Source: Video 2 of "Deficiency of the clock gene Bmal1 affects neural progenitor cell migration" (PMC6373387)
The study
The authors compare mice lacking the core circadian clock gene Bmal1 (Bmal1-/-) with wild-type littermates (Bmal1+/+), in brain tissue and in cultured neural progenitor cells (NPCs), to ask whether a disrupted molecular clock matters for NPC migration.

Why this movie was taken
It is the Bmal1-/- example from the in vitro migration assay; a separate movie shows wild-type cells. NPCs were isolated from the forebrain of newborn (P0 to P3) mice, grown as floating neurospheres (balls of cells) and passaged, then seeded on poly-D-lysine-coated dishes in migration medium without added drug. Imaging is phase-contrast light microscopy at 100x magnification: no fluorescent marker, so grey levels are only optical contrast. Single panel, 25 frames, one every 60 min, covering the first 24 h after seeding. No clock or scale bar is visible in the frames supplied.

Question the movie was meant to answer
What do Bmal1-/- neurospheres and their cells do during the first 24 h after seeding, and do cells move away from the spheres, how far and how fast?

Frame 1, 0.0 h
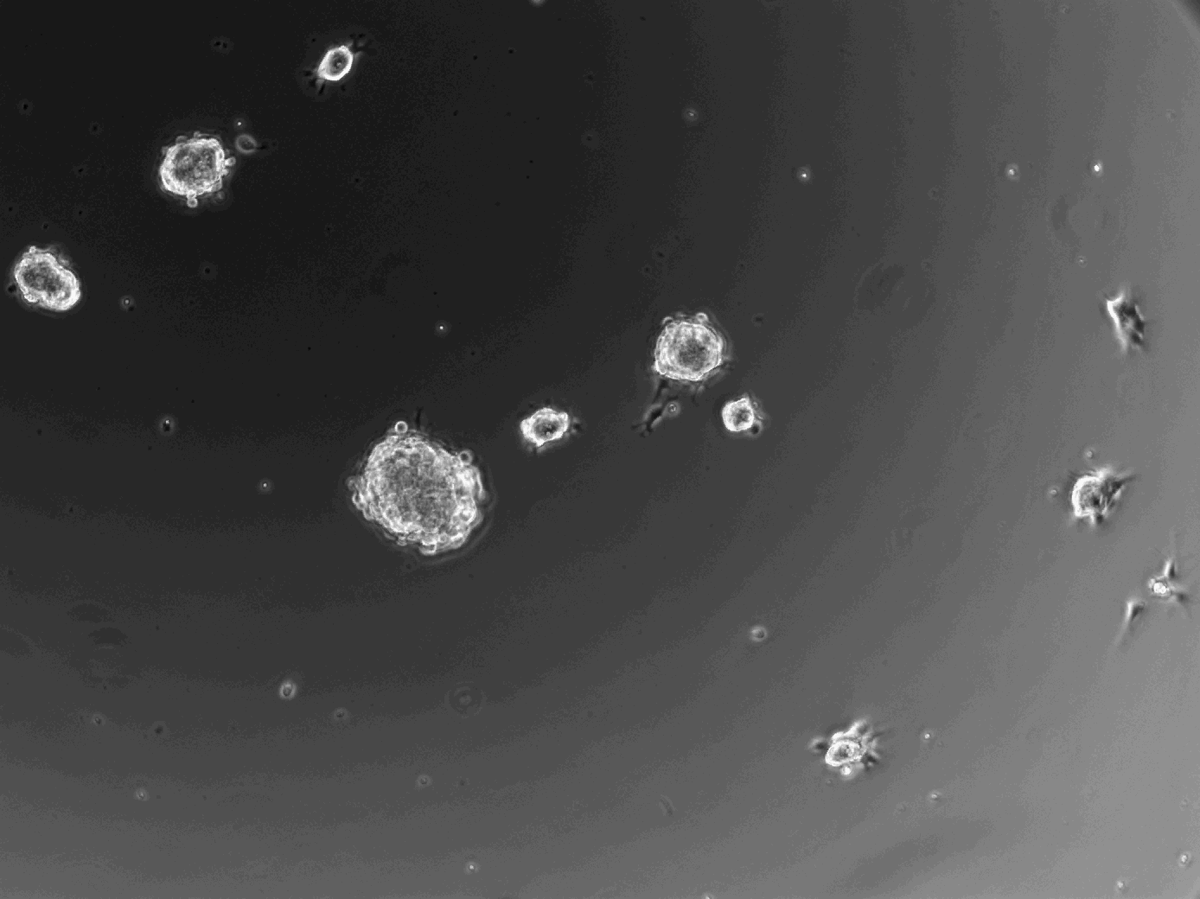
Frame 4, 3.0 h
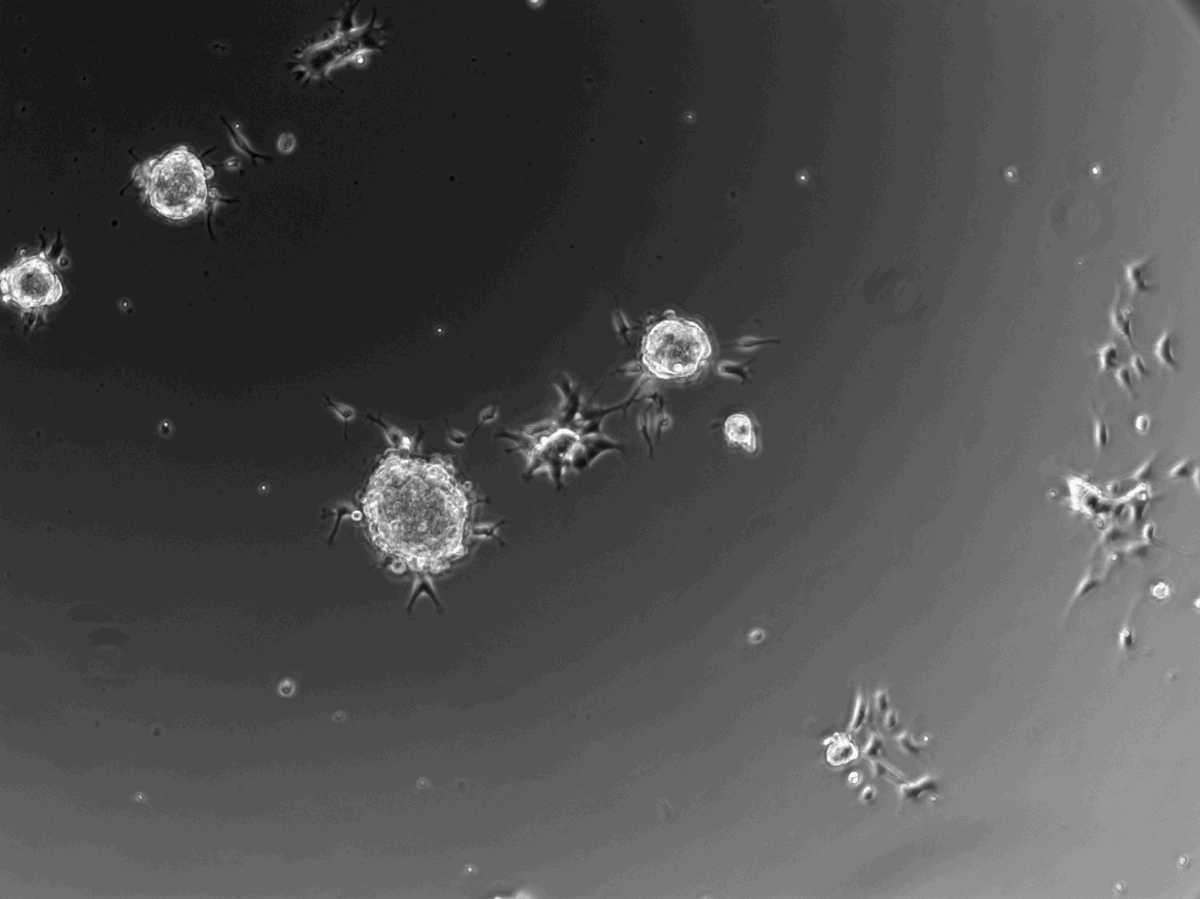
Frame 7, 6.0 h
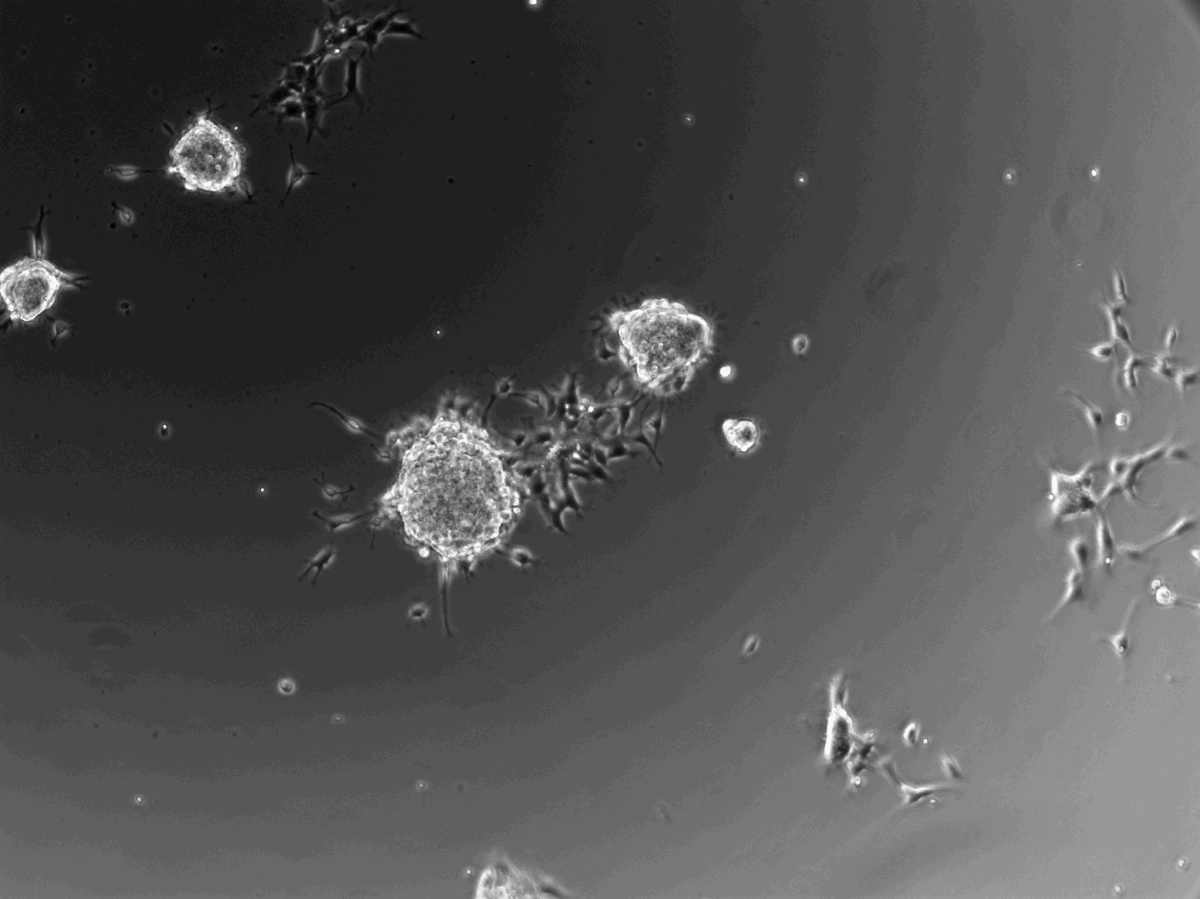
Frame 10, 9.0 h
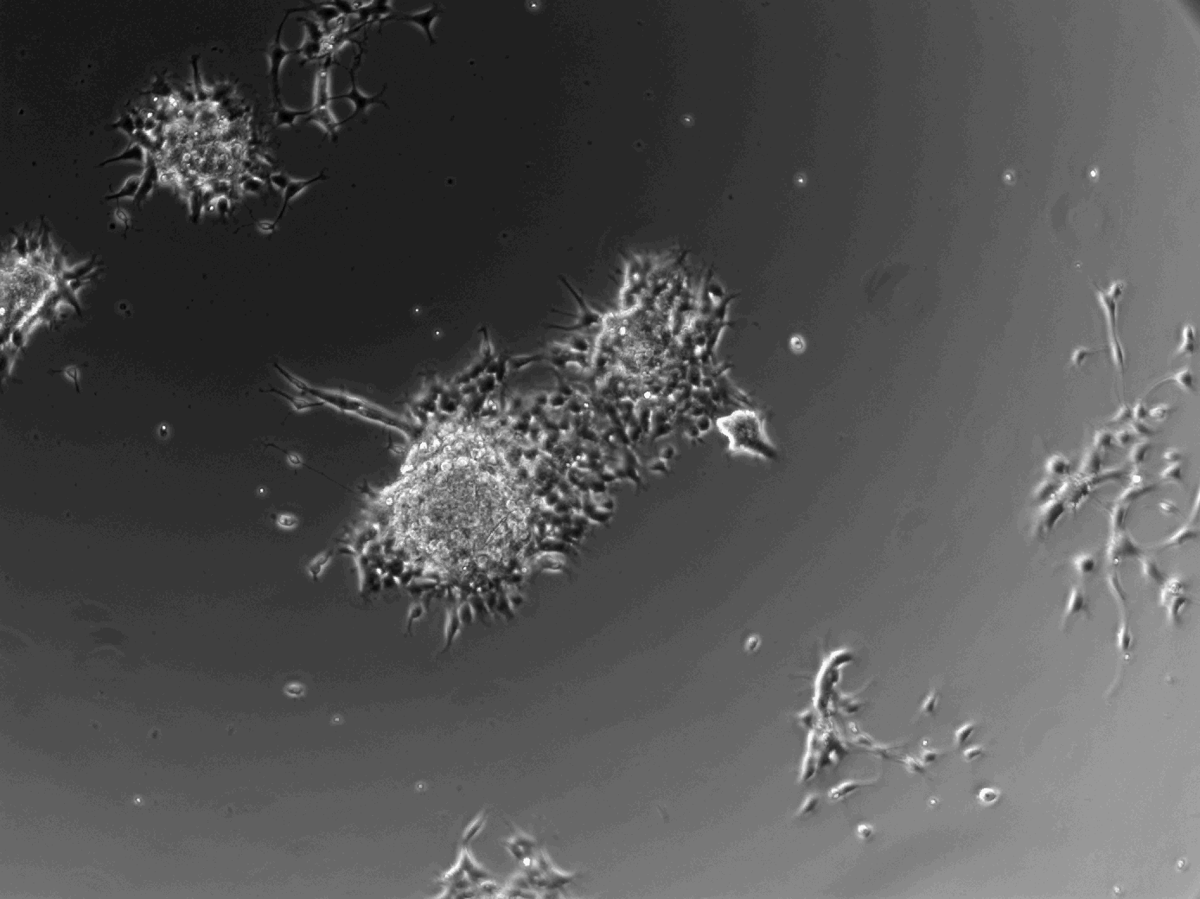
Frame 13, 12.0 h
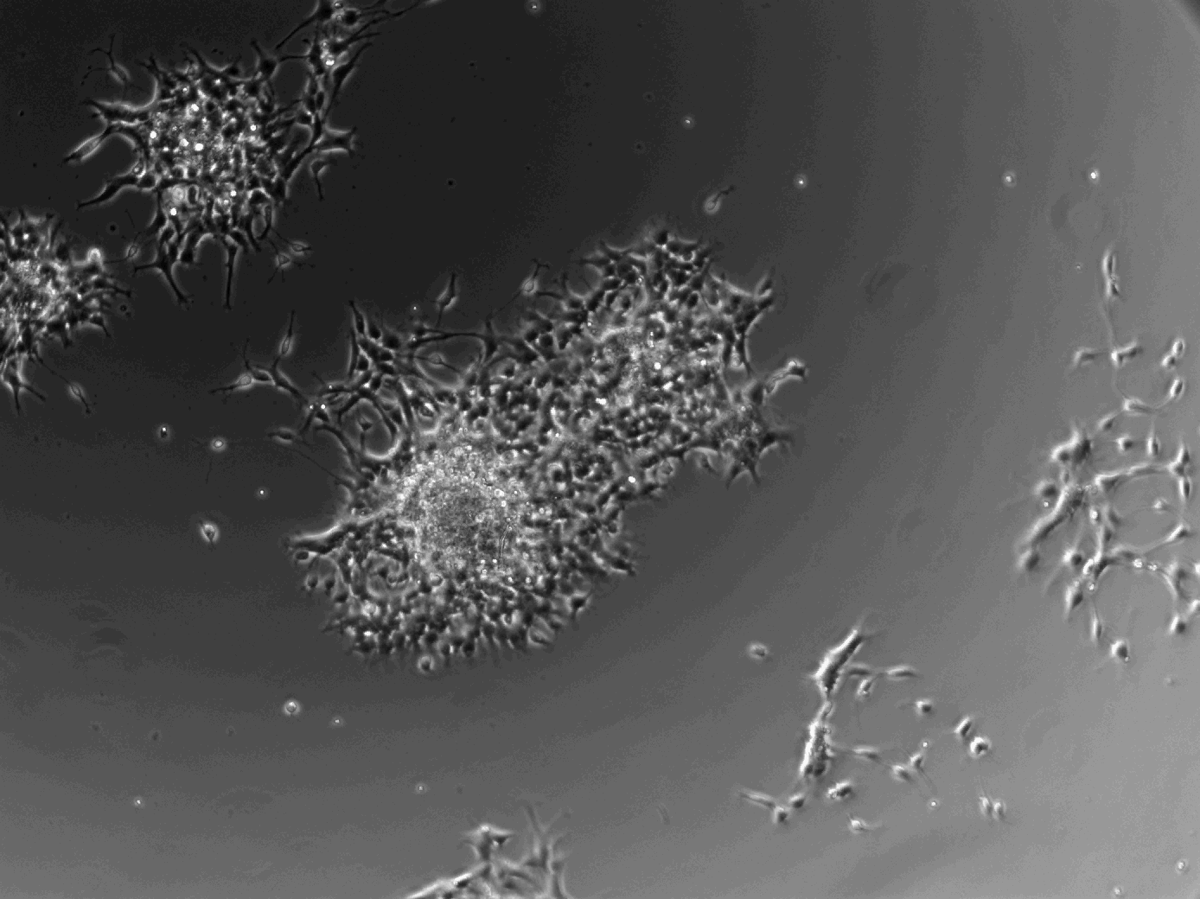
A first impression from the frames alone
Separate spheres of different sizes start flattening within the same few hours. After hours as compact balls, the medium sphere collapses at about 5-8 h, the largest grows a skirt at 6-8 h, the corner and outermost spheres flatten at about 7-9 h, and the small round sphere follows at 8-10 h. The corner and outermost spheres are not visibly joined to the main group at that stage, and the order does not follow size. If each sphere simply wetted the substrate when its own traction beat its cohesion, size should matter more. A dish-wide timer is a possible alternative: matrix the cells deposit, a conditioned medium factor, or slow upregulation of adhesion receptors after plating. The small clusters that spread by 0-2 h argue against a strict common clock and may lack the cohesion that delays spheres.

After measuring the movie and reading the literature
Brain-cell balls flatten after hours of delay
Five of five larger balls of clock-mutant mouse brain cells in this movie stay compact for about six hours and then flatten within about four hours of each other, but smaller clusters in the same field flatten earlier and balls in two of three sister dishes scatter by five to nine hours, so a dish-wide timer is not supported.

The first reader saw something real. In this Bmal1-knockout dish, five of five larger spheres, 52 to 141 pixels wide, keep their outline until about 5 h. Their radius passes 1.25 times its starting value at 6-9 h and 1.5 times at 7-10 h. Loss of the bright rim, usable in three of the five, gives 8-10 h. Most had already released protrusions or single cells from 1-3 h, so they were attached while they waited.

The dish-wide timer does less well. First, five of five small clusters in the same field flatten by about 5 h or are already flat at the start, though none is smaller than the little sphere that waits to 7-10 h. Second, the synchrony repeats in one of three other movies: five of six catalase spheres go at 6-7 h, but wild-type times are 10, 11 and 17 h and H2O2 times 6, 11, 11 and 15 h. Third, the clustering by dish seen when all four dishes are pooled (p about 0.02) disappears when dishes are compared within genotype (p 0.23 to 0.67), and the five spheres of this movie are no tighter than random fives from the two knockout dishes (p 0.28 to 0.37). Genotype, drug and preparation are confounded, and the interval between seeding and the first frame is unknown.

The reader was right that size does not set the order in a simple way: across 18 spheres rho is 0.20, p 0.43, and the sign differs between dishes. Within this movie, though, small clusters mostly go first, so a size effect at the small end remains possible. Distance between spheres does not predict how far apart they flatten (34 pairs, rho about 0.1), although contact fits three of five spheres here by eye.

The most economical account is a sphere-local delay, similar among sister spheres because they share a starting state. What changes inside them, whether adhesion receptors, own matrix or cell-cell cohesion, is untested.

The source paper plots the mean leading front every 3 h, which early escapees dominate, and does not describe this delay. The nearest study on the same coating reports linear area growth over 8 h. Similar timing of separately followed sister spheres has been described for cancer cells. What is left is a descriptive lag between first single-cell exit and collective flattening in these dishes. Late seeding into a used dish, and many isolated spheres per dish, would test it.

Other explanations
1. Dish-wide timer (conditioned medium, incubator settling, shared matrix), about 10%. For: main SD 1.1 h; pooled clustering by dish. Against: clustering vanishes within genotype; 5 of 5 small clusters in the same field go early; 2 of 3 other dishes scatter by 7-9 h (rim).
2. Contact with neighbours or matrix from escaped cells, about 15%. For: the middle cluster spreads first and touches medium and large spheres at 5-7 h, and the small round sphere flattens when the sheet reaches it at 9-10 h, so 3 of 5. Against: corner and outermost spheres flatten without sheet contact with the main group, though single cells and the top cluster are near; distance does not predict timing difference.
3. Size-set wetting, about 7%. For: small clusters go first in main (rho 0.69 if the small late sphere is dropped). Against: rho by dish -0.89, 0.50, 0.32, 0.12.
4. Genotype or drug sets the delay, about 5% as the main cause: both knockout dishes 6-10 h, both wild-type dishes 6-17 h; two dishes each, two of four with drug.
5. Artefact or chance, about 3% for the flattening itself (visible by eye; two measures). For the tightness alone, chance is a serious rival (p 0.28-0.37 within knockout).

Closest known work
Nearest: PMC4779939 (opened, passages), SVZ neurospheres of 100-200 um on poly-D-lysine, imaged every 10 min for 8 h. Same: sphere footprint on this coating. Differs: reports linear growth to 2-2.5x by 8 h, no lag and no per-sphere onset. Left as new: a lag of about 6 h or more in larger spheres while single cells already leave, a descriptive point.
PMC10690954 (opened, passages): pancreatic cancer spheres on plates, adhesion and spreading similar among the 10 spheres of each line but different between lines. Same: sister spheres behave alike. Differs: other cells, uniform seeding.
PMC12442610 (opened, passages): breast carcinoma spheroid wetting, faster in larger spheroids. Same: collective flattening. Differs: speed, not onset delay.
PMC6373387 (source, opened). Other search hits read as abstract openings only; none describes synchronous onset.

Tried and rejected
Phase-correlation drift: failed, not used. Automatic centres: lost one or more small spheres in H2O2 and catalase; replaced by hand centres for main and rim contrast for all. The measures disagree in places: H2O2 medium sphere 6 h by radius (bridging cells) but 11 h by rim; H2O2 largest agrees at 11 h; wild-type small sphere 15 vs 17 h; wild-type bottom-left sphere 12 vs 10 h; main small round 7-9 vs 10 h; main largest keeps a bright core well after its skirt starts. With radius values substituted, wild type ranges 11-15 h and H2O2 6-15 h; conclusions hold. Onsets of three early clusters were set by eye as 0 h. Centres set by hand, not blind. The catalase late sphere flattens at about 10-14 h and rounds up again by 18-24 h, so flattening is not always final. P values are descriptive, since spheres in a dish are not independent.

